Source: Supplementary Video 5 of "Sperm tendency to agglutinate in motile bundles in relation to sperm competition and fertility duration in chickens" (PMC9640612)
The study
The authors compare semen from roosters of two Egyptian chicken strains, Sharkasi (naked neck) and Dandarawi (normally feathered). They examine how the sperm behave and move, their shape and size, the outcome of competition after mixed insemination, and how long hens stay fertile.

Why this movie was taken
It belongs to a dilution series in which semen from each strain was extended with Lake and Ravie diluent from 1:1 to 1:200 (v:v) and filmed. This one is Sharkasi semen; the text cites it for dilutions up to 1:40, so it is probably 1:40, but the frames carry no label. It is a single phase-contrast view of live, unstained sperm; no fluorescent marker is used. The preparation is probably a drop under a coverslip, but this is not stated for this file. Sperm videos in the study were recorded at 30 frames per second; the playback rate here, magnification and scale are not given. There is no clock or scale bar. The closing frame is a video-editing software logo, not data.

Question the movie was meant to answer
How are the sperm arranged, and how do they move, at this dilution of the semen?

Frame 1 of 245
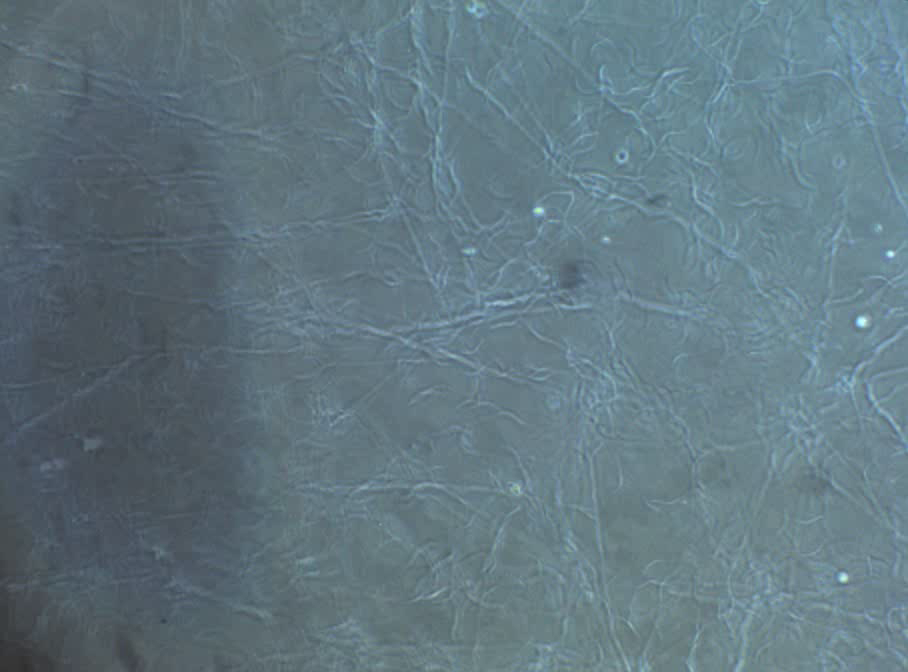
Rooster sperm are thread-like cells: a slender, slightly curved head tipped by a small acrosome, a short mitochondrial midpiece and a long flagellum, together roughly 0.1 mm long. Dynein motors slide the axoneme's microtubule doublets past one another, and the resulting bending waves push the cell forward. Undiluted fowl semen holds billions of sperm per millilitre, so neighbours constantly touch and can align. The dilution series asks whether that order survives as diluent spaces the cells apart, weakening steric and hydrodynamic coupling and thinning any seminal plasma factors that might make them stick.

Here, at what is probably 1:40, the Sharkasi sperm are still far from evenly dispersed. Many lie side by side in long strands, several cells thick in places, that branch and cross into a loose network, while curved single sperm occupy the gaps. Only the heads of these singles are probably bright enough to see. The strands are probably the thread-like bundles already described for this strain, in which many tens of sperm are held by wrapped tails and an adhesive coat and bundles join into a net within a minute of collection (PMC9338266). This frame cannot itself separate adhesion from alignment, or show who is swimming. The few round bright bodies may be non-sperm cells or droplets. The shading and dark spots belong to the optics, so they are not places where sperm are missing.

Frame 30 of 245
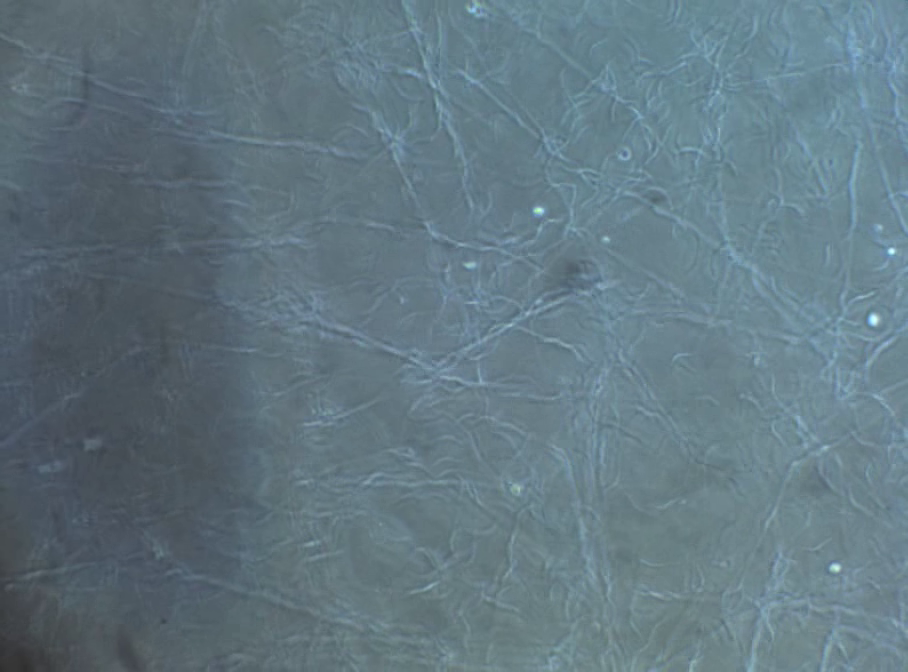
The Sharkasi sperm are active, and their strands shift, bend and reconnect rather than holding as fixed fibres. Over about a second (if playback matches the 30 frames per second recording), the two strands crossing near the centre open into a sharper V as their junction moves. Above them a strand bends and joins another running sideways, while a thick one near the margin thins and breaks up. Several round bodies do not move at all, and two others drift modestly in different directions, so bulk flow is unlikely to explain this. The cells' outlines change within about a tenth of a second, as expected of beating flagella, whereas the strand pattern takes about half a second to lose half its likeness to itself. Beating cells therefore seem to be wriggling within strands that outlast any one posture.

Such turnover argues against a rigid mucus scaffold, but not against adhesion between sperm, because the glued bundles known in this strain are themselves motile and join one another (PMC9338266). Not every cell takes part: a curved sperm and a small cluster in the gaps stay put, perhaps stuck to glass or immotile.

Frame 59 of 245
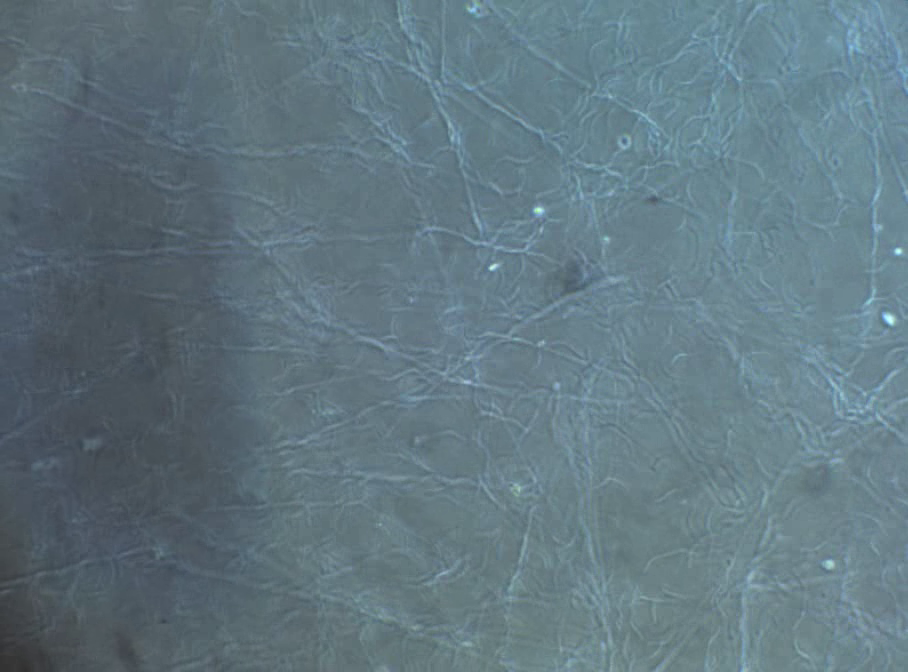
Sperm on both sides of the central junction probably fall into line or link up, because the arm rising toward the dark spot gains a continuation beyond the meeting point within the first third of this interval and the V becomes an X. The extension appears much faster than anything slides along the arm: its bright details wobble and creep only slowly along the strand, with no steady stream of cells passing through. Local sperm and short strands already lying on that side are therefore the likelier source. The strands may also cross at different depths, so cells need not push through one another.

Joining and leaving are visible elsewhere. Above the X, one strand lengthens to meet the sideways strand while its neighbour fades. At the lower right, a strand lengthens to link with a cluster, thickens, then frays, all in about a second at real-time playback. A long diagonal strand nearby breaks up while sperm gather into a tangle beside it.

Such rapid joining and loss shows that links between strands are not permanent; it does not show whether cells inside a strand are glued. The curved sperm noted earlier still has not moved, and the drifting round bodies move in opposing directions, again arguing against bulk flow.

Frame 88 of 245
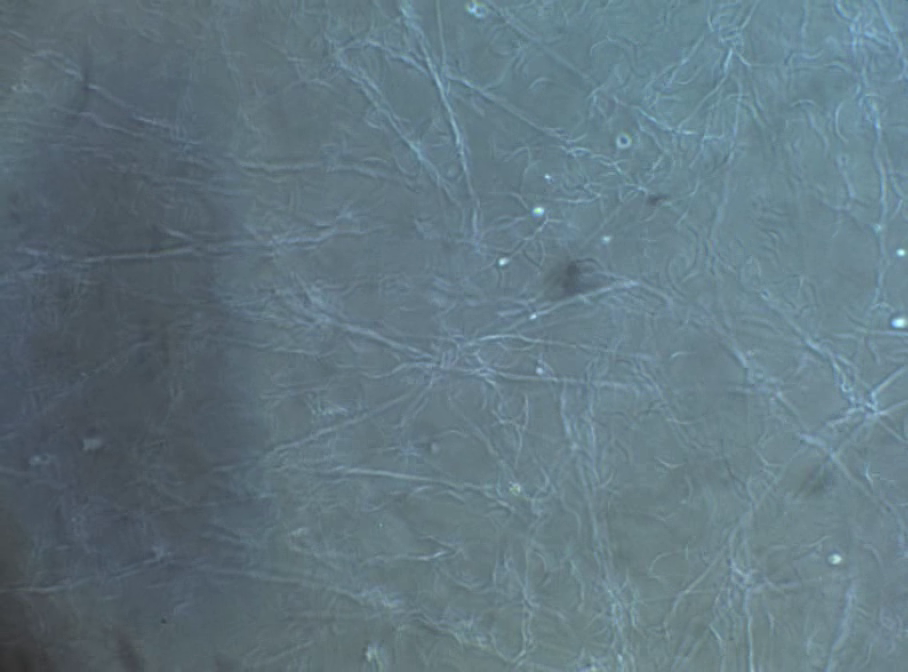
The Sharkasi sperm partly draw out the tangle at the lower right but do not undo it. It loosens in the first half of the interval, and two narrow, fairly straight strands then extend from it and cross. At their crossing a small compact knot of cells remains by the end. The cells' own thrust may pull overlapping neighbours into parallel, while those at the meeting point stay wrapped or stuck together. In this strain, bundles are reported to link where tails wind round one another (PMC9338266), and a knot with straight arms fits that, although strands overlapping in depth could look similar.

Elsewhere, the sideways strand above the centre is gone by the middle of the interval, while beside it a frayed strand tightens until it converges with the long steep one. The central X becomes a looser, many-armed hub as its rightward arm strengthens, so crossings may be where strands join.

The strand along the far side persists, frayed at its lower end. The same curved sperm stays put, and round bodies still drift in different directions.

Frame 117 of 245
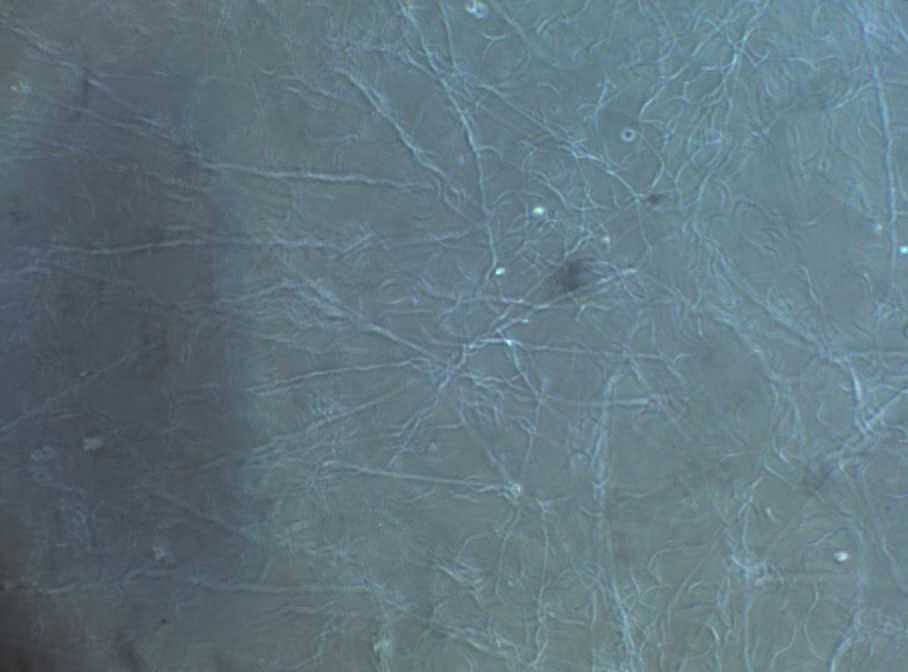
The Sharkasi sperm recruit more neighbours into strands this interval, and strands grow tip by tip into one another. The steep strand above the hub lengthens down to the small round body beneath it, while a sideways strand from the shaded side stretches across to meet it. Farther up, a ragged string of curved sperm draws into one diagonal strand by mid-interval. Below the hub, a new strand appears at about the same time, and the loose paired lines beside it close into a thicker cord. Several strands also end at a round body that never moves, as expected if bundles stick to stationary objects, which they do in this strain (PMC9338266). Shifting focal depth could exaggerate some of these gains.

At the lower right, the knot left in the tangle tightens where its arms meet and stays in place to the end of the interval, even though one of the two crossing strands bends and loses its continuation. Arms therefore change faster than the knot, which points to some lasting attachment there rather than alignment alone. A round body at the upper end of the new strand moves toward the hub's arm while staying at the strand's tip, so it is probably attached and pulled by the sperm.

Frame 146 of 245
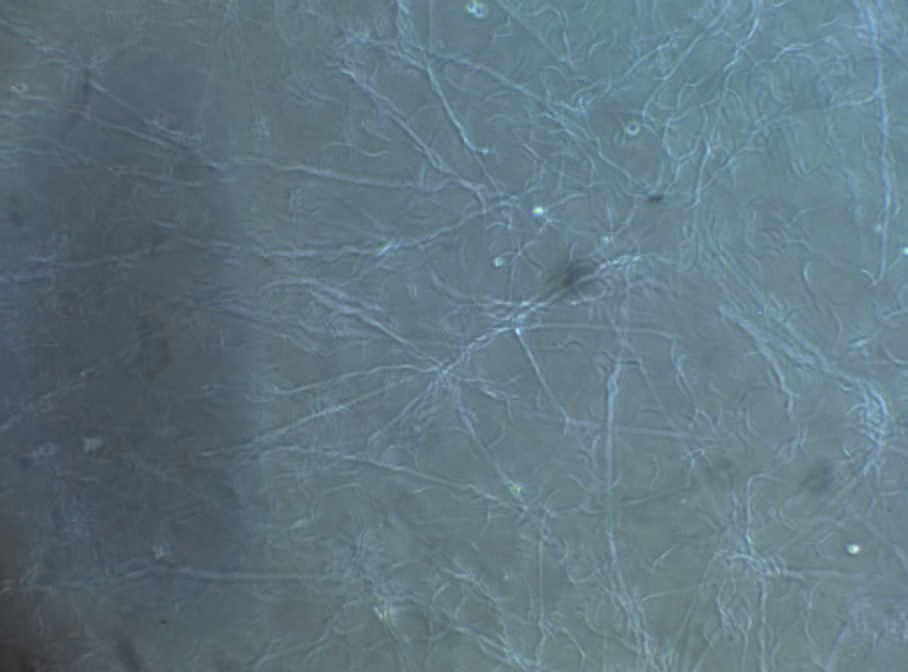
The Sharkasi sperm give up one strand and reroute another. The steep strand that had reached the small round body loses its lower part around the middle of the interval, and its free end retreats upward to a blunt tip. The bundle may be drawing back along its own axis, or sperm may be dispersing into the gap; sinking out of focus could add to the loss. The sideways strand that met it now bends up to join the neighbouring diagonal strand instead, so the junction moves rather than vanishing.

Around the hub, order increases: arms converge more tightly, the arm passing the dark spot becomes a more continuous cord, and a kinked branch straightens. At the lower right, the knot stays in the same place but opens from a compact cluster into a looser star, with a firm side arm by the end. Free tips thus come and go while the points where strands meet persist, as expected if sperm hold on to one another at junctions, though local crowding could also keep them there.

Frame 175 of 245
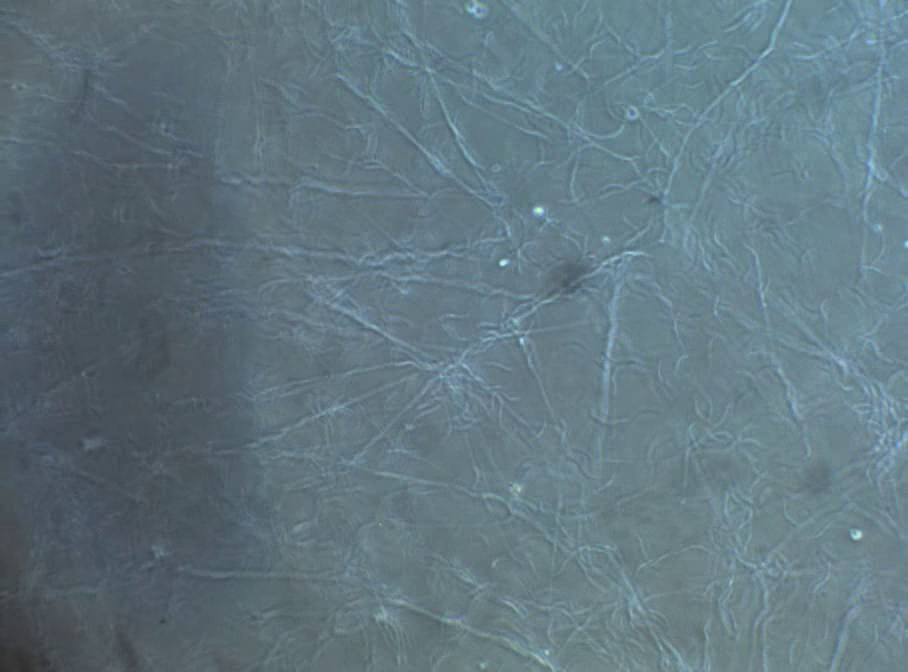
The Sharkasi sperm probably move along a strand as a group, so a whole strand can travel. The steep strand below the large dark spot extends its upper end to meet the hub's arm by about the middle of the interval, and its lower continuation fades late. Details within it also creep slowly in the same upward direction, which supports a modest slide of the whole strand, although recruitment above and dispersal below, or a change of depth, could add to it. Slow travel fits what is known of bundles in this strain, which swim at about half the speed of single sperm (PMC9338266).

Farther up, ragged curved sperm draw into one long strand late in the interval. It reaches the small dark spot and nearly joins the same arm, so separate strands are linking up. Meanwhile, the paired diagonal strands on that side loosen as sperm form a steeper strand across them, and the hub's lower side frays into a fan of curved cells while its centre holds. Local order keeps re-forming without the whole population adopting one direction, which suits motile bundles that meet, link and fray better than a fixed scaffold.

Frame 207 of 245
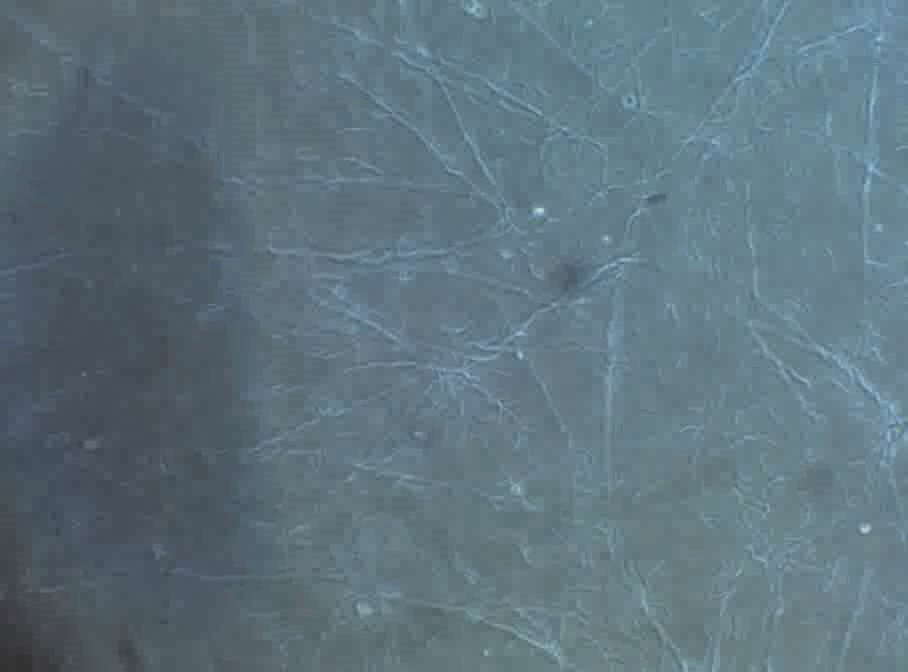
The Sharkasi sperm keep rearranging until about two thirds of the way through this interval (about 6.5 s at real-time playback), where the live recording ends. The long strand that had reached the small dark spot loses its lower part, while a short curved strand from beside the spot extends toward the tip of the hub's arm, so the near-link forms by another route. The steep strand below that arm straightens and regains its lower continuation while its upper contact thins. Details within it now creep slowly downward, so the group that had been moving up has probably reversed, either because its sperm point both ways or because tension from its attachments pulls it back. The sideways strand higher up tightens into one line, and the knot at the lower right is still there. A bright round body beside the large dark spot blurs, probably leaving focus, so depth remains a real alternative for some losses.

Afterward the picture is held unchanged and compression erases fine curved cells; neither should be read as sperm stopping or dispersing.

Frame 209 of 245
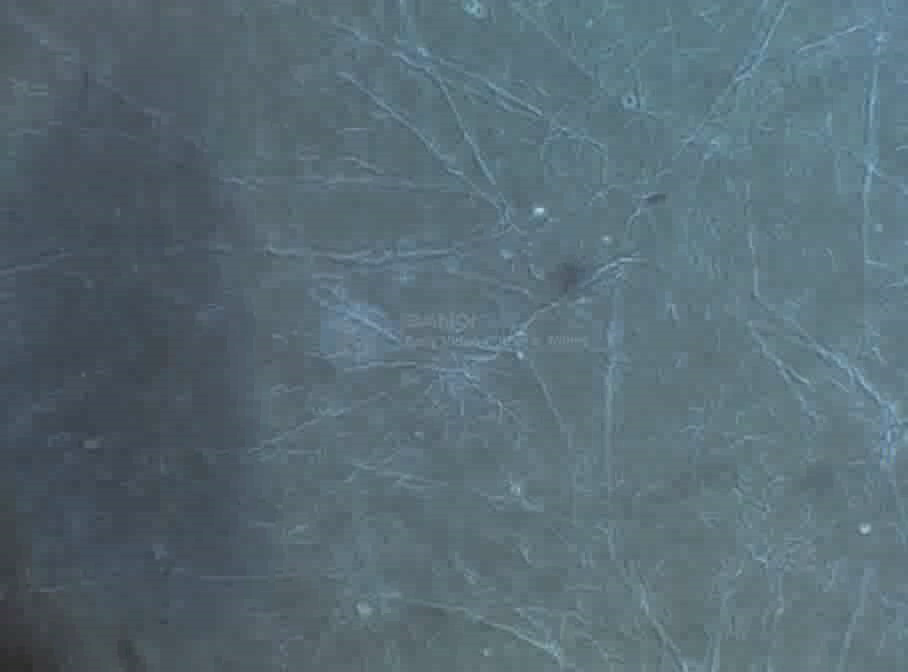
The Sharkasi sperm show no new rearrangement here: the hub, the arm passing the dark spot and the steep strand below it all keep their positions. The editing logo is fading in over a held image, so this stillness and the loss of fine curved cells say nothing about motility.

The sperm's last usable arrangement is therefore the one already described, a network of strands meeting at knots, with curved cells in the gaps. At this dilution, probably 1:40, strands still form, link and fray within about a second at real-time playback, yet some meeting points outlast their arms. Motile bundles that are partly stuck together explain both features, and such bundles are known in this strain (PMC9338266); collisions and shared flow probably help to align cells. The movie alone cannot separate sticking from alignment, or exclude changes of depth, because individual heads and flagellar beats are not resolved within the strands. Comparison with higher dilutions would show whether this order depends on crowding, though dilution also thins seminal plasma.

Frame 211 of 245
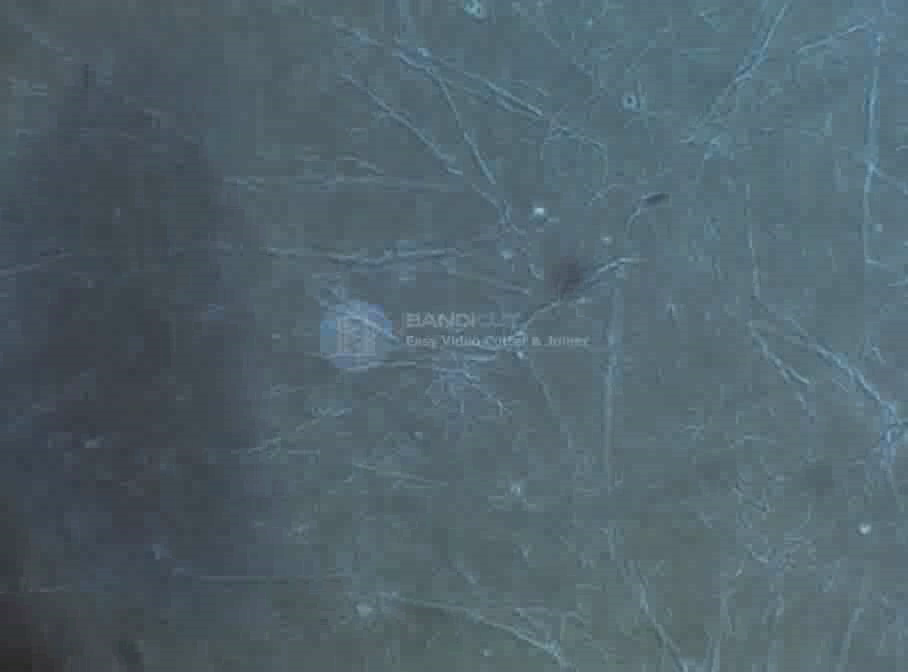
The Sharkasi sperm do nothing new that can be read here: the hub, the arm passing the large dark spot, the steep strand below it and the forked strand at the far side all stay in register. Fine curved sperm below the hub, and the thin strand descending from it, grow fainter in place without sliding, bending or changing partners, because a held image is dimming under the closing logo.

The interval therefore neither supports nor weakens the view that these are motile bundles held together at least partly by adhesion, with alignment by collisions and flow also possible.

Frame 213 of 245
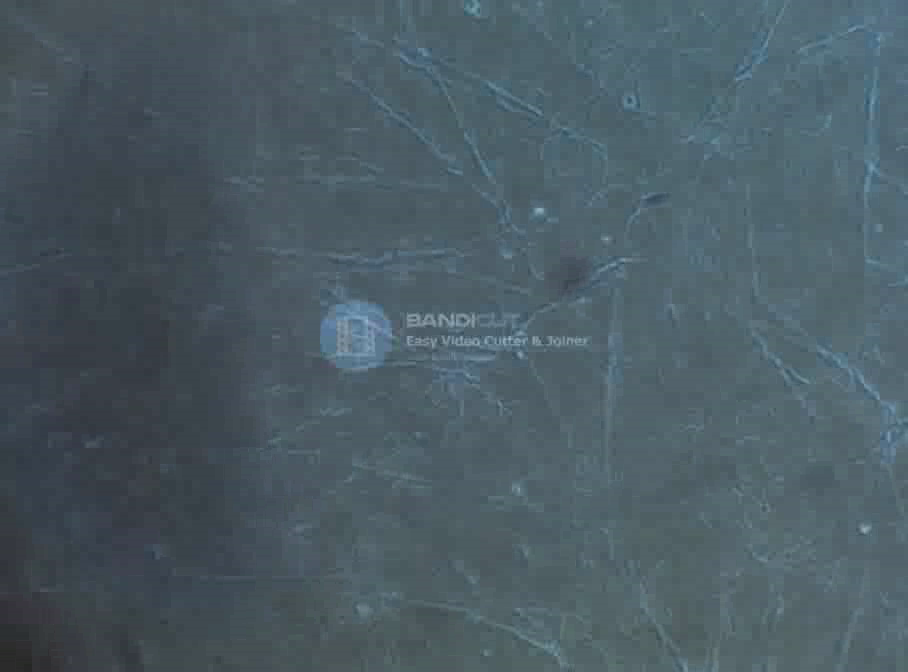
The Sharkasi sperm show no rearrangement over these two frames: the hub, the arm beside the large dark spot, the steep strand below it and the forked strand at the far side keep the same positions and contacts. The sideways strands toward the shaded side and the curved cells at the lower right lose contrast where they lie, with no strand end sliding or retreating. Sperm swimming out of a strand should instead shift its tip or fray it, as happened earlier, so this uniform loss belongs to the closing fade over a held image.

The stillness therefore says nothing about whether flagella were still beating, and it is not evidence of a rigid network. The case for motile, partly adhesive bundles rests on the turnover of strands and the persistence of knots seen before the fade.

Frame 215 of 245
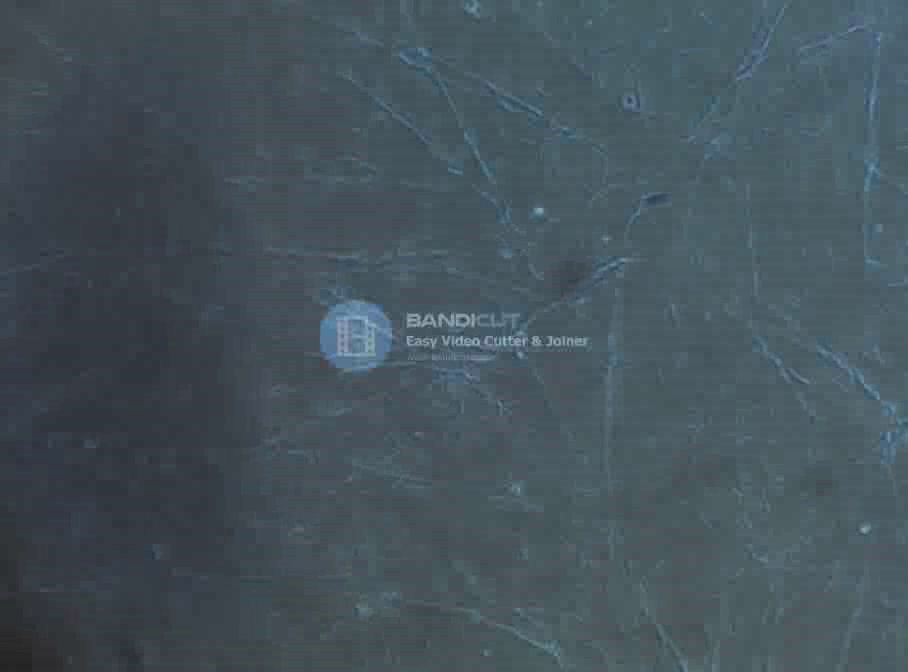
The Sharkasi sperm again show no rearrangement: the hub, the arm beside the large dark spot, the steep strand below it and the forked strand at the far side keep their positions and contacts. Sperm bordering the shaded side, and the sideways strands there, only lose contrast where they lie as the closing fade deepens, so their fading is not dispersal or sinking. Even the round bodies, which drifted while the sperm were moving, hold their places, because the image is held; the sperm have not been shown to stop.

Nothing here bears on motility or on how far adhesion and alignment each contribute.

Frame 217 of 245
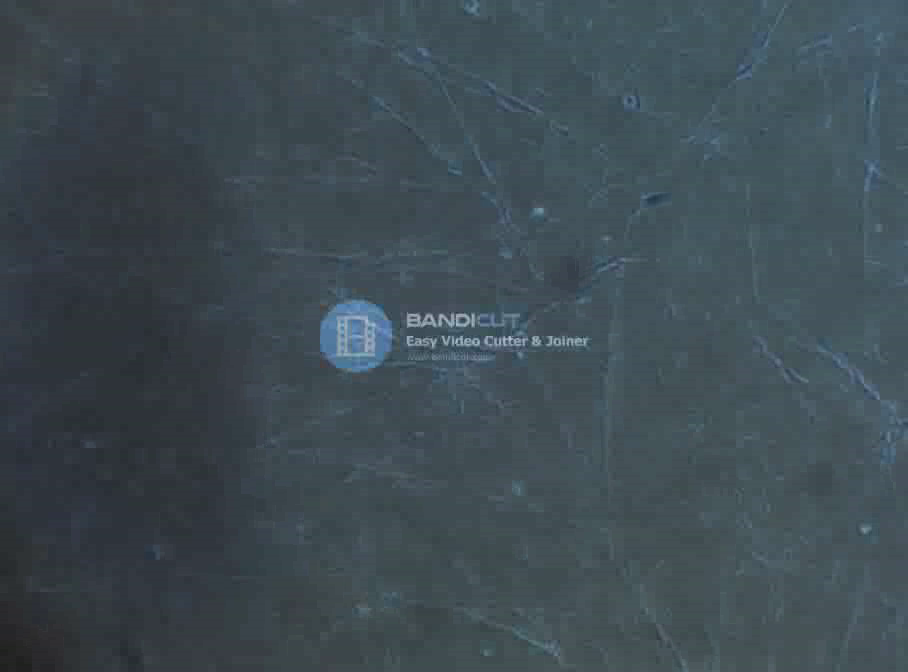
The Sharkasi sperm again do nothing that can be read as behaviour: the hub, the arm beside the large dark spot, the steep strand below it and the forked strand at the far side keep their positions and contacts. The far-side strand seems to lose its lower end, and the fan of curved cells below the hub thins. However, both fade where they lie in a held, dimming image, and no strand slides, bends or frays, so this is lost contrast rather than sperm leaving.

Apparent shortening here should therefore not be equated with the earlier retreat of the steep strand, which came with rerouting of its neighbour while the sperm were visibly moving. The interval adds nothing on motility or adhesion.

